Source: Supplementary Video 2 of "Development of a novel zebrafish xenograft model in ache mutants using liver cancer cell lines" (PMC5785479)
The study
The authors inject human liver cancer cells into the yolk sac of zebrafish embryos from crosses of ache(sb55) heterozygotes, and compare tumours in homozygous mutants and their siblings. The ache gene encodes acetylcholinesterase, the enzyme that breaks down acetylcholine; sb55 is a loss-of-function point mutation in its active site.

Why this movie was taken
It documents the touch-evoked tail response test ("tail-test"), used to identify heterozygous parents and to sort their offspring. From the text, this file shows the group classed as homozygous mutant (ache -/-), at about 72 hours post-fertilization; a companion movie shows +/? siblings (heterozygous or wild-type). Several larvae lie in one field and a dark pointed tool is brought to them. The view appears to be plain transmitted light, with no fluorescent marker; the text does not mention injected cells for this test. Single panel; no printed clock or scale bar, and the frame interval is not stated.

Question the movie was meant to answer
How, if at all, do these larvae move when their tails are touched?

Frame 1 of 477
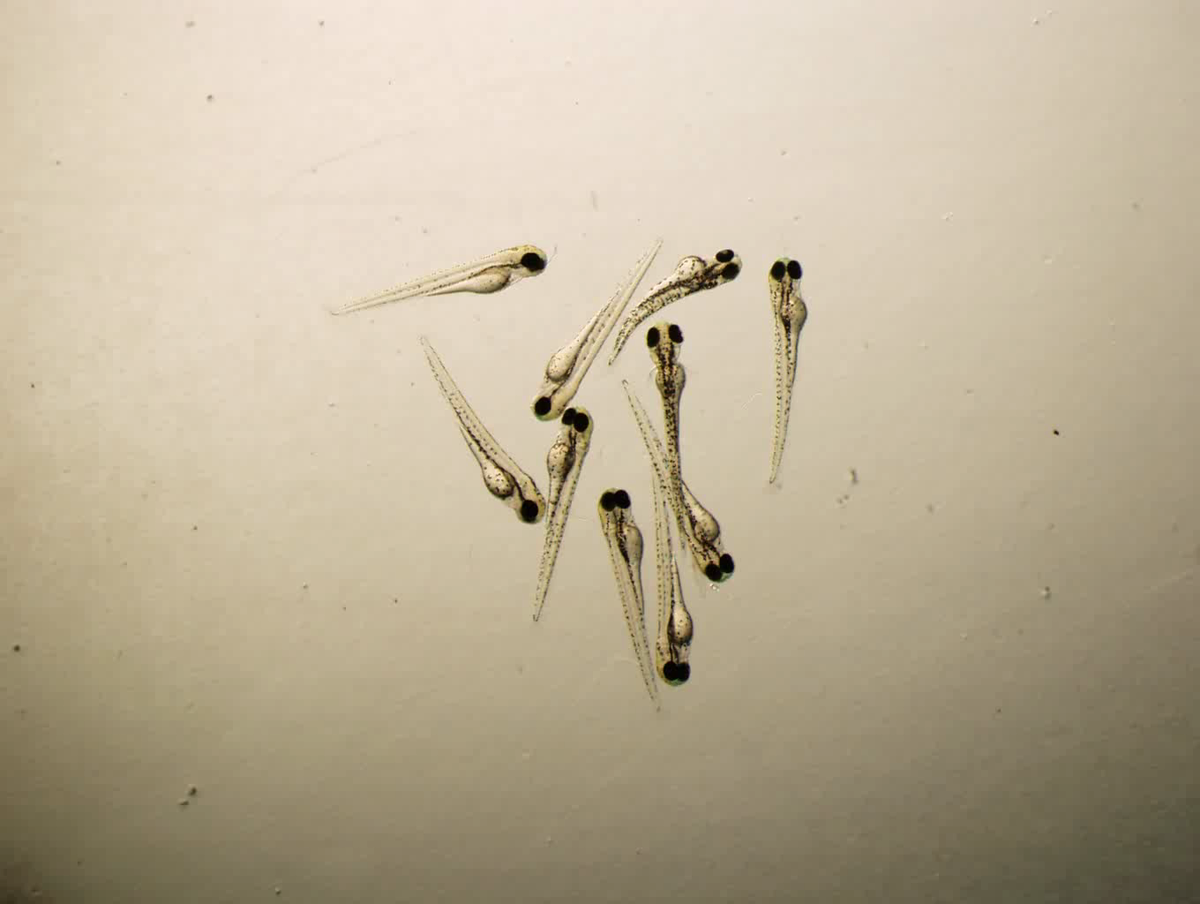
Ten zebrafish larvae lie at rest before any touch, and the circuit about to be tested runs from skin to trunk muscle. Normally, Rohon-Beard sensory neurons in the tail detect touch and drive spinal and hindbrain circuits. Motor neurons then release acetylcholine onto nicotinic receptors of the muscle fibres, first on one side of the body and then on the other, so the larva bends and swims away. Acetylcholinesterase clears the transmitter between pulses, allowing each side to relax. Other work on ache mutants shows that zebrafish lack a second cholinesterase to compensate, and that mutants lose motility as muscle fibres degenerate and sensory neurons die early. A failed response could therefore arise at the synapse, in the muscle or in the touch neurons, and this test alone cannot separate them.

The larvae have developed to about the expected stage, with heavily pigmented eyes, rows of melanophores along the trunk and yolk still in the belly. Most have straight, slender trunks, and one is curved, so there is no gross body defect at this magnification. Some lie on their sides, but that posture is common before the swim bladder inflates. One still frame cannot show whether they are paralysed or simply resting.

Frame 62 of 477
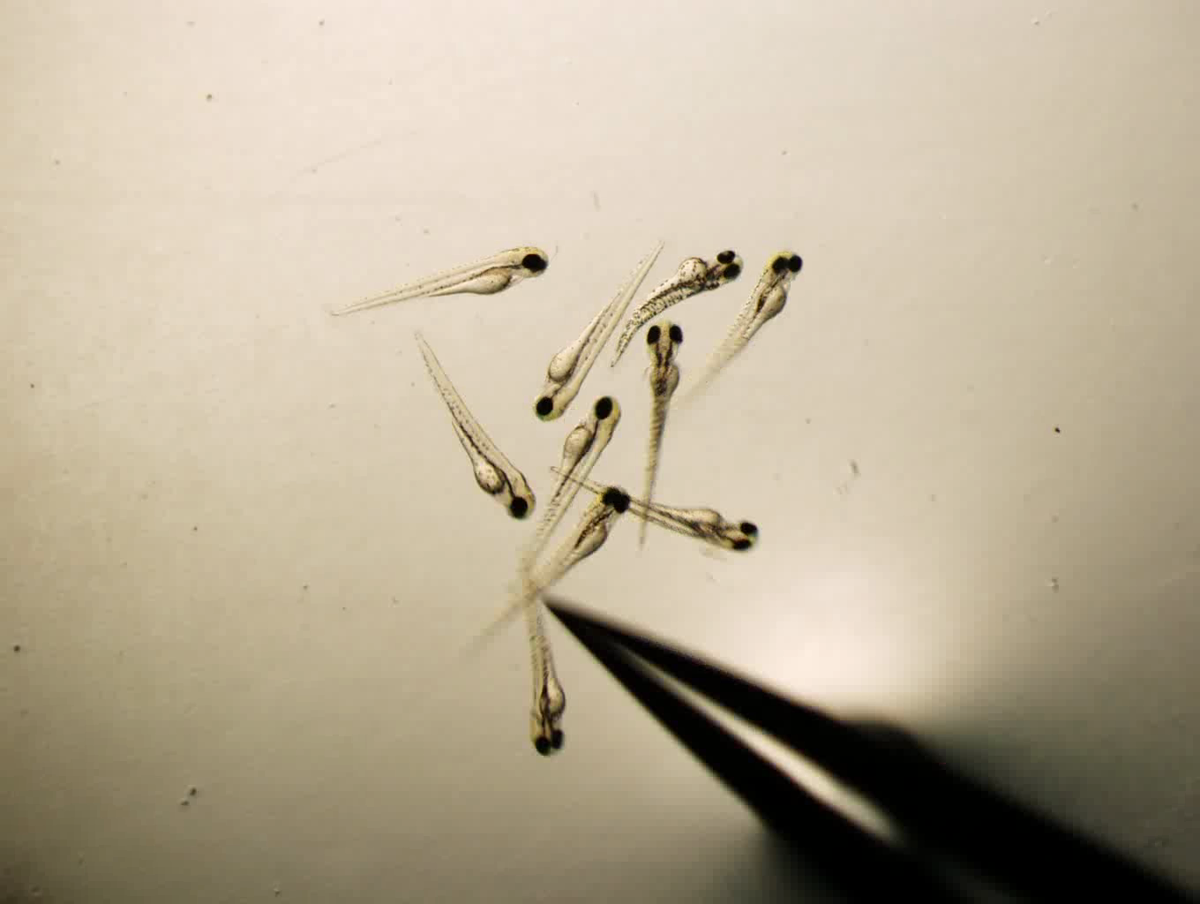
The larvae fail to launch an escape once the forceps reach them, as expected if touch is no longer converted into alternating trunk contractions. The first larva approached ends up with its tail swung round toward the group while its head barely moves. The next is pressed along its trunk and also keeps its place. As the tool passes through the lower group, several larvae are turned or shifted, one by more than half a body length, yet all ten stay clustered. In the companion sibling movie, by contrast, the first larva approached bends and blurs in one frame, and within two more frames it and four others have left their places and the field.

These moves look mostly like passive pushing, because they follow the tool's path and the larvae away from it hardly move. The blurred tails could be trembling or simply lifted out of focus. Most frames in this stretch repeat the one before, so only about a dozen separate moments are recorded and a weak twitch between them would be missed. Without acetylcholinesterase, lingering transmitter probably leaves muscle fibres unable to contract and relax in sequence, though fibre degeneration or lost touch sensing would look similar.

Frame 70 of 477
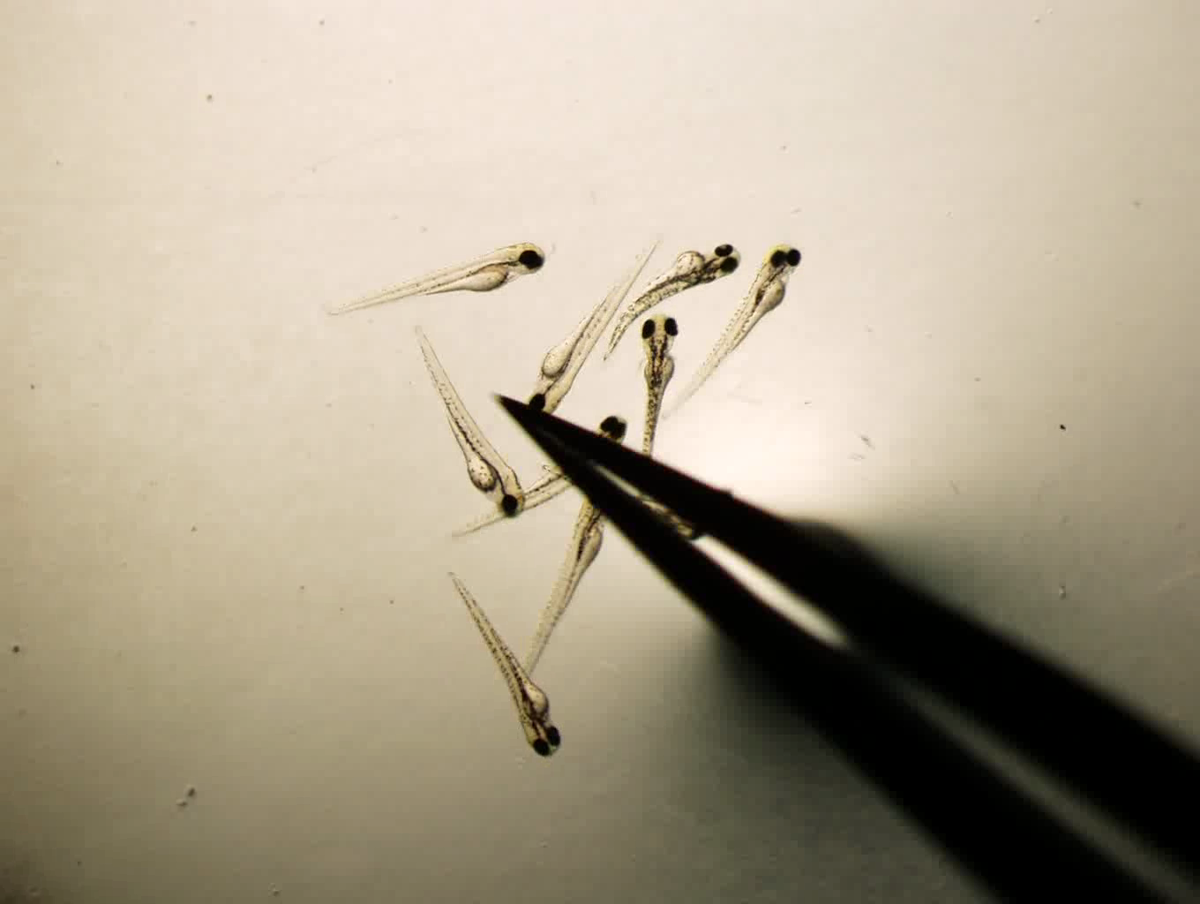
The touched larvae still produce no escape, and their displacement stops as soon as the push passes. Three of them change angle while the forceps sweep up through the group, although the frames before this sweep repeat a single image and cannot show whether the larvae had been still. The lowest larva swings its tail away from the tool around a nearly fixed head, and its trunk stays straight. The two beside it also turn, without the strong C-shaped bend and tail beats that open a normal escape. All three then keep their new angles while the tool moves on, which suggests drag rather than self-propelled swimming, although a brief twitch hidden within the sweep cannot be excluded.

The tip now reaches the head of another larva, which stays in place so far. Head skin is normally supplied by trigeminal neurons rather than Rohon-Beard cells. If this contact also fails, a shared defect at the synapse or in muscle becomes more likely, but contact is uncertain here and one instant is too short to judge.

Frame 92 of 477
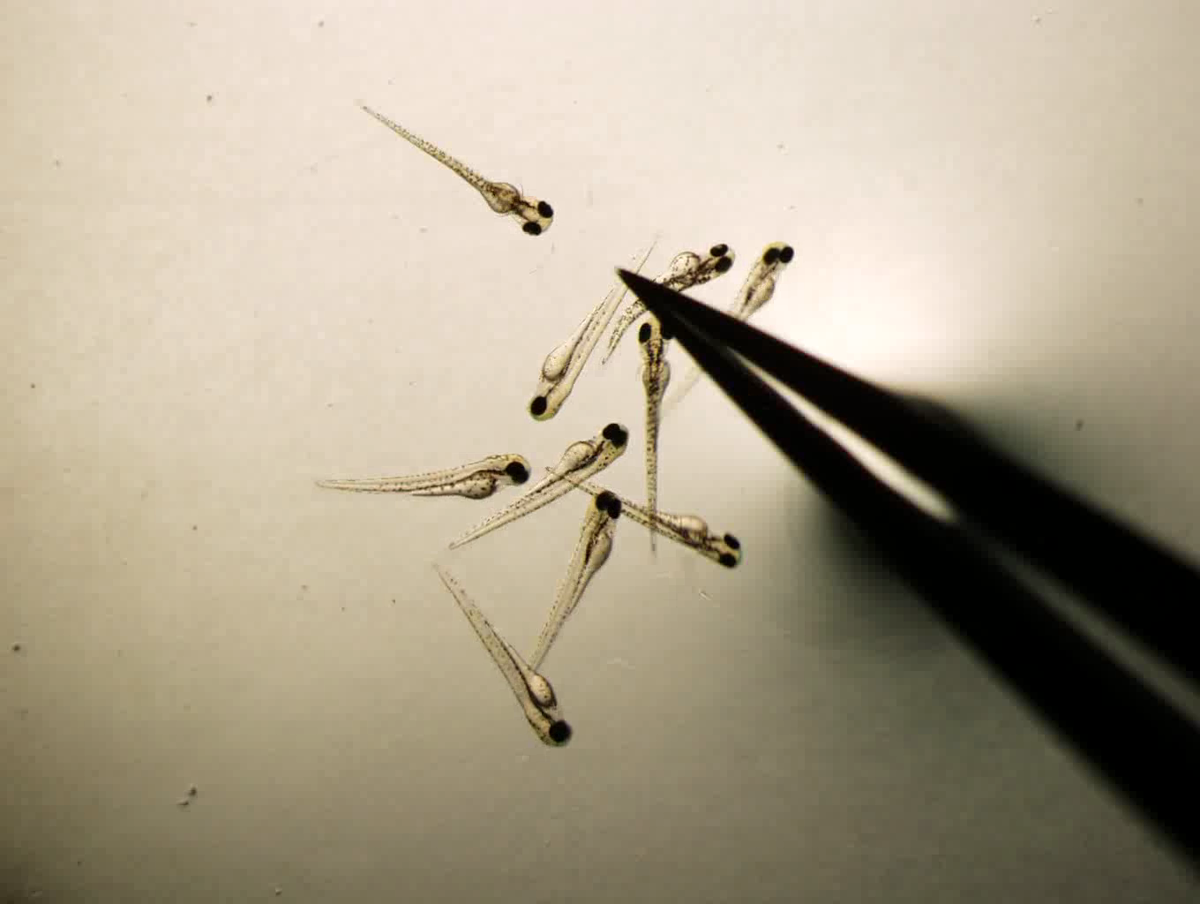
The larvae still make no escape swim, but one now shows a movement that is not so easily put down to pushing. After the tip reaches its tail, the uppermost larva swings round by roughly 50 degrees and rolls from its side to belly-down. The tail keeps turning a little after the tip lifts away, so displacement does not always stop with the push. Water dragged by the forceps could do this, as could a brief, weak trunk contraction. Its head travels less than a fifth of a body length and the trunk ends straight, so any contraction produced no sustained swimming.

The larva at the lower right shows how far a passive trunk can bend. While the forceps shaft lies over it, its body bows into a deep arc; once the shaft lifts, it lies straight in nearly its old place, without a tail beat. The larva on the left pivots some 65 degrees about its head as the tool sweeps past, then stays put. The lowest rolls onto its side, so rolling alone does not show active righting. The head-touched larva never left its place, which fits a defect shared by both touch pathways, though contact remains unproven.

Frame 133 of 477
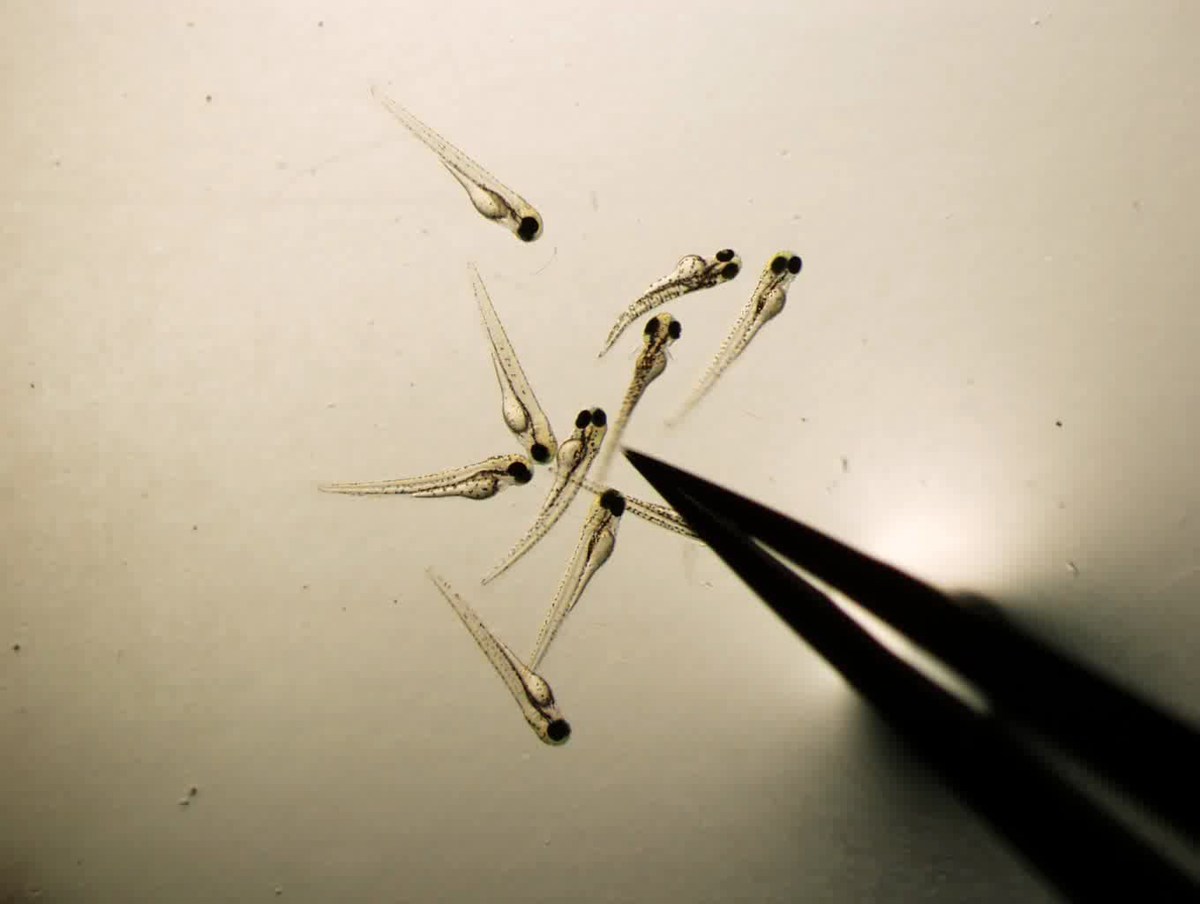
The larvae again fail to launch an escape, although the forceps reach or closely pass the tails of several in turn. Pivoting around a slowly drifting head, the larva left of the tool swings its tail through about 50 degrees and settles beside its neighbours with a straight trunk.

Two larvae show more than simple dragging. The curved one has its tail lifted almost straight, then bends back once the tip leaves. The rightmost has its tail swept across its neighbour and returns as the forceps withdraw, its head nearly fixed. Recoil of the stiff notochord and trunk, or water pulled by the tool, probably explains this, but a weak contraction could too. Neither leads to repeated tail beats.

The uppermost larva has rolled back onto its side, which weakens the earlier hint of active righting. The newest contact sweeps a central larva's tail aside and turns its neighbour, too recently to judge a response.

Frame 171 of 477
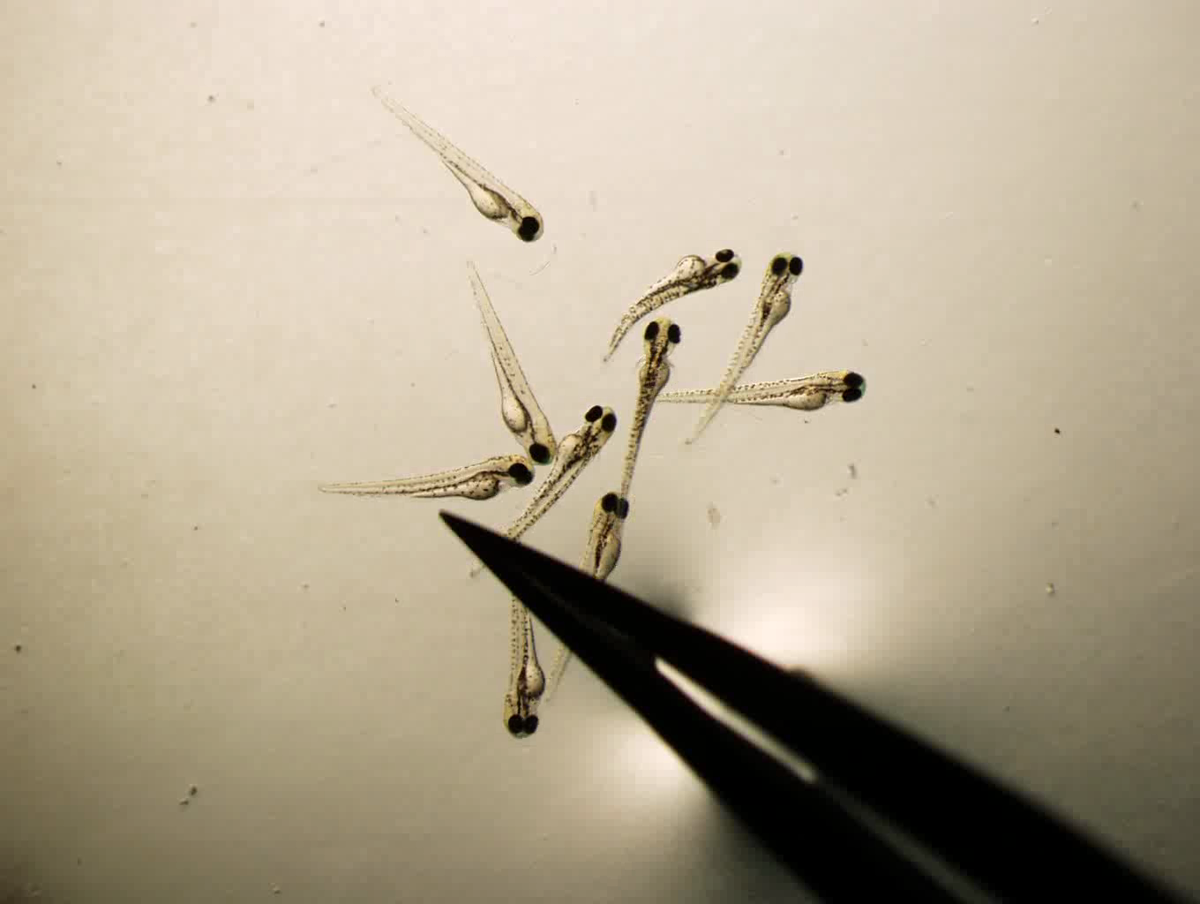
The lowest larva gives the first clear sign that muscle can still contract, but it does not swim. The forceps rest almost still on a neighbour's tail, about half a body length away. Within a single exposure, the lowest larva blurs from its resting pose into a one-sided bend: its tail sweeps a wide arc toward its belly side and its head swings, while the tool stays sharp. In the next frame it lies belly-down with a curved trunk, its head almost where it was. The neighbour's tail, which had rested against its belly, is knocked aside at the same moment. A recoil released through that tail is possible, but movement this fast beside a still tool is better explained by a twitch, either touch-evoked or spontaneous. No opposite bend or travel follows, so one contraction did not become alternating tail beats.

When the forceps then cross this larva, its tail follows them one way and back through about 60 degrees, its head near one spot, as a passive body would.

The lower right larva, blurred with the tip against its trunk, is carried nearly a body length by an upward stroke and comes to lie straight across the upper right larva's tail. Pushing and dragged water probably explain this. The central larva's tail, bent aside at the last contact, also ends nearly straight. The uppermost and curved larvae, away from the tool, barely move.

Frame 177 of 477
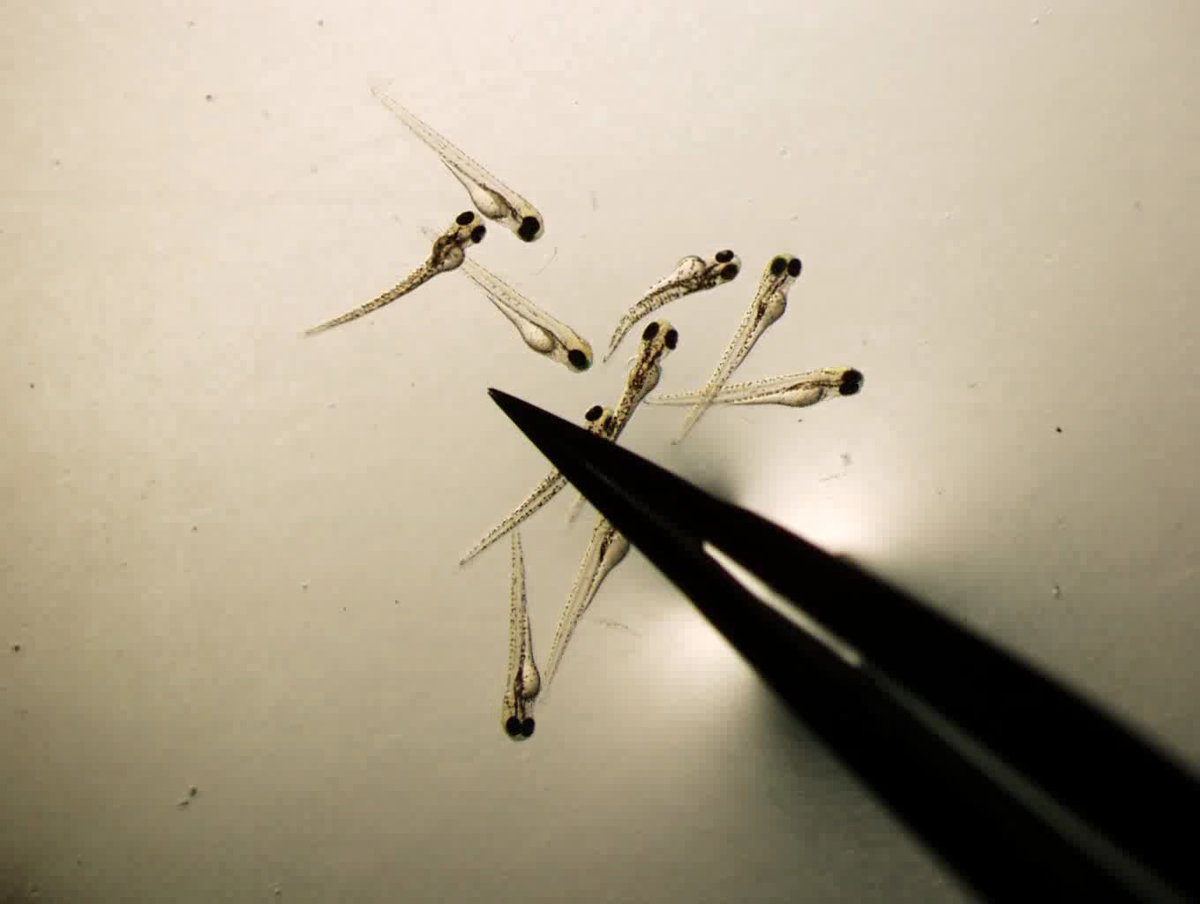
The larvae still do not swim away, although the left larva now gives a second, weaker hint of a muscle response. As the forceps jerk up against its head and belly, it is thrown more than a body length, rolls belly-down and stops beside the uppermost larva. Its blurred head outpaces the tip, its trunk bends, and it drifts on while slowing after the tool drops back, so a brief contraction may have added to the push.

Pushing and water flow remain the likelier cause. Unlike the lowest larva's twitch beside a still tool, this move starts with a stroke. The larva first travels mostly sideways, along the tool's stroke rather than along its own axis, and its neighbour shifts and turns in the same instant. No alternating tail beats are evident, and it settles with its trunk still gently curved. The uppermost larva, despite its new neighbour, hardly moves.

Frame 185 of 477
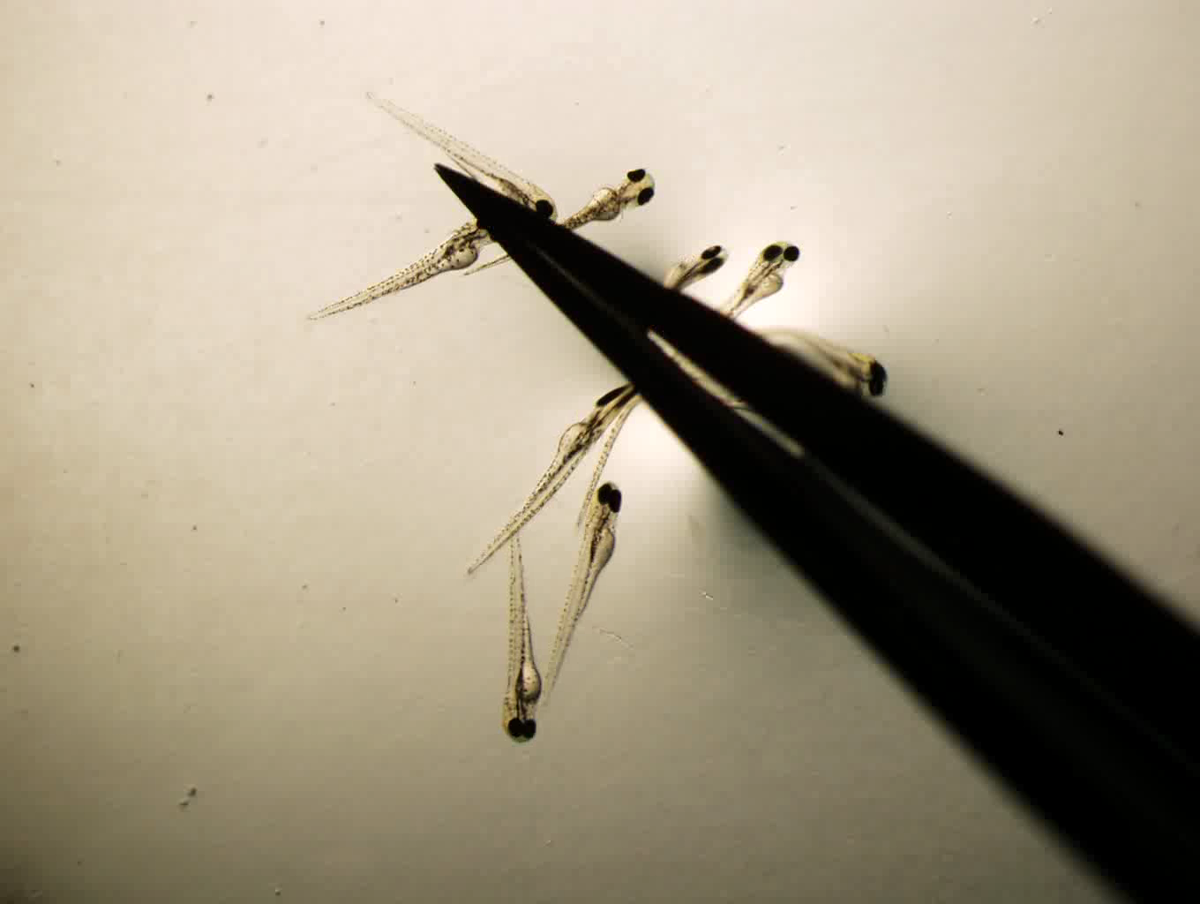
The larvae still do not swim away, but one makes a move as large and sudden as the start of an escape. The side-lying larva just below the left one lies in the forceps' path as they jerk upward. By the next frame, its head has moved about a body length and its axis has turned some 70 degrees. It also rolls belly-down. A weak contraction could have helped, but its body shifts along the tool's stroke while its tail stays comparatively still, as expected from a push near the head and belly. It then stops and holds its new place beside the uppermost larva. Effective alternation of left and right muscle would have carried it onward.

The forceps then sweep over the upper larvae. The rightmost larva, under the shaft, arches its trunk and tilts its head down. Pressure could force this bend, as could one-sided contraction, which lingering acetylcholine might plausibly support. Its response must be judged after release. The two lowest larvae, away from the tool, stay put.

